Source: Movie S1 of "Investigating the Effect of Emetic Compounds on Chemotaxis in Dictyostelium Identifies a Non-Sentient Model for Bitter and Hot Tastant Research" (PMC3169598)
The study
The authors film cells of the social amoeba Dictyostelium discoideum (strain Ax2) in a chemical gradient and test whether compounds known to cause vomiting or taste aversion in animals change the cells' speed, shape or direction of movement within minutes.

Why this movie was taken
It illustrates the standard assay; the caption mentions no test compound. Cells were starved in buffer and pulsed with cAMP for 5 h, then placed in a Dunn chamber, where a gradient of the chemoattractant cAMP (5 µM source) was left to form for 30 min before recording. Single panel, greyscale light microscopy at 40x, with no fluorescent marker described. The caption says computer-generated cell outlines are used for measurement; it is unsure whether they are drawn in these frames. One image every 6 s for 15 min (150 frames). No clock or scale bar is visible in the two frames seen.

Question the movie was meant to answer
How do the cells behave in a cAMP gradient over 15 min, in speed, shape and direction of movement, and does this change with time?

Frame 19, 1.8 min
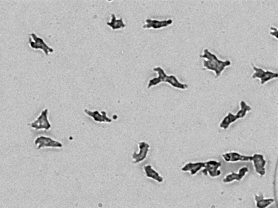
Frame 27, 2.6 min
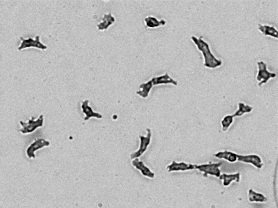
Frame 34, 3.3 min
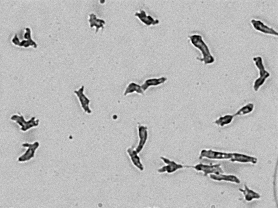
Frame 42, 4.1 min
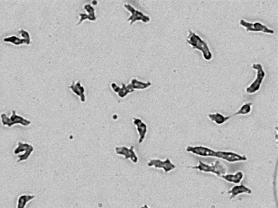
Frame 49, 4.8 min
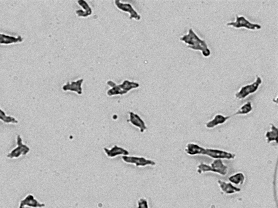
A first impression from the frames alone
A stalled front becomes a dark-rimmed sphere that stays in place while the cell moves past it, in two separate cells. Seen: in both cases a blunt front stalls, a round dark-rimmed body with a bright centre appears at the tip, and a new pseudopod extends past it. The sphere hardly moves relative to the substrate, so it shifts rearward within the cell outline before vanishing (between 2.6 and 2.9 min, and after about 12.4 min). The notes treat only the file's sphere and leave debris or a cell fragment open. A repeat in another cell and place makes chance debris less likely. Inference: a rounded lobe of the old front may lift off or dome up, acting as a small lens, and then be reabsorbed. A macropinocytic cup or large vacuole, or a particle taken up and carried out of focus, are alternatives.

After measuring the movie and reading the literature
Crawling amoebae briefly ball up, then stretch onward
In two crawling amoebae the front balled up, a new front pushed out past the ball, and the ball then shrank away at the back of the cell; other cells in the same film ball up and spread again in a similar way, so this is probably ordinary rounding rather than a special structure.

The sequence the first reader described is there in both reported cells, 2 of 2. In the long cell a small ring forms at the tip at frame 17, grows by frames 23-27, and a new front passes it from frame 25. In the leader of the file a flat front rounds at 108-109, a clear ring stands at 118-122, and a lobe extends up and left. Fixed specks show that the stage is steady. The leader's ball stays within about 2 px over frames 108-123. The other moves about 7 px rearward, so 'stays in place' holds for one of the two.

Neither ball vanishes suddenly. The dark blob shrinks from 54 to 3 px between frames 25 and 31 in the first cell and from 43 to 2 px between 123 and 129 in the second, each at the rear of the cell that moved on. I first took the last dark spot as proof that the ball had become the tail. A control weakens that: 28 of 53 ordinary right-hand tips and 24 of 53 left-hand tips are just as dark. The continuous shrinkage remains as evidence; flow of material is inferred.

Other cells in the movie round up too. All 3 whole-cell roundings viewed closely put out a lobe from the ball, and two show the same ringed look. None of these 3 began as the front of an advancing cell, so they support the optics and the re-spreading but are not repeats of the whole sequence. The reported balls have about half the volume of small rounded cells, so the rounding is partial.

The best explanation is partial rounding followed by re-spreading from a new pseudopod. For the first case a vacuole remains a real rival, because the ring starts small and moves backward; a dye would be needed to decide. For the second it is less likely, since the ball is most of the visible leader at frames 116-117. Debris is unlikely, but the bare-site test works for the second case only. Movie S2 offers one rounding cell with a later lobe, after compound addition.

The source paper reports rounding only after compounds and plots averages for untreated cells. The nearest known result is that stalled pseudopods of walking Dictyostelium become stationary bumps retracted at the rear after about a minute (PMC3212573). What remains new is the ringed, spherical form in two cells. A follower touches the rear in both, but the cell in a check rounds up with no neighbour in contact, so no cause is claimed. The practical point is small: at least 3 untreated cells rounded and put out lobes again within 15 min, in an assay that scores rounding.

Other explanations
1. Macropinosome or large vacuole: about 20% for case 1, 8% for case 2. For: in case 1 the ring starts small at the tip, grows and moves backward inside the outline, as a vacuole would. Against: in the 1 clear vacuole seen (Movie S2) the lumen is pale in a dark cell, though focus differs; in case 2 the ball is most of the visible leader at frames 116-117. A fluid-phase dye would decide; it cannot be run here.
2. Debris or ingested particle: about 4%. Both rings build up over several frames and shrink gradually, and nothing is left behind. The bare-site test supports this for case 2 only; in case 1 the site was already covered by cells at frames 1-15.
3. A separate small cell or fragment riding on the file: about 5%. For: cells overlap at both places. Against: both arise continuously from a front.
4. Bleb: about 2%. Against: about a minute or more in duration, half a small cell in volume, and the ball does not advance the edge.

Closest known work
Nearest, PMC3212573 (opened): in walking Dictyostelium stalled pseudopods often become side bumps that do not move on the substrate and are retracted at the rear after about 1 min. Same: stalled protrusion, roughly fixed in place (case 2), passed by the cell, lost at the rear, similar time. Different: the bumps are at the side and thought to be adhesion sites, not ringed spheres. What is left as new is only the spherical, ringed form in 2 cells.
PMC3547869 (opened): starved cells change circularity and distance to the substrate; it did not find rounding up tied to its impedance signal.
PMC1368985 (opened): cycloheximide rounds amoebae; mentions the cAMP 'cringe' reaction.
PMC5051935 and PMC5532237 (not opened, search openings only): blebbing under resistance.

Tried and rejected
Loose template matching: 638 hits in the main movie, including ordinary vesicles; not used. Strict ring detector: 76 tracks, many folds or vesicles, so no rate is given; it catches case 1 for 3 frames only. Its drift test locked onto wrong pixels and was replaced by a check. Dark tail spot as a marker of draining: rejected after the control, 28/53 and 24/53 ordinary tips are dark. Area conservation: not measurable, cells merge. A check failed on a software error and was rerun as a check. Right-edge rings at frames 98-126: too crowded. Fig 1 scale bar not applied, different field. Searches found no paper on this exact sequence, which is not proof of absence.

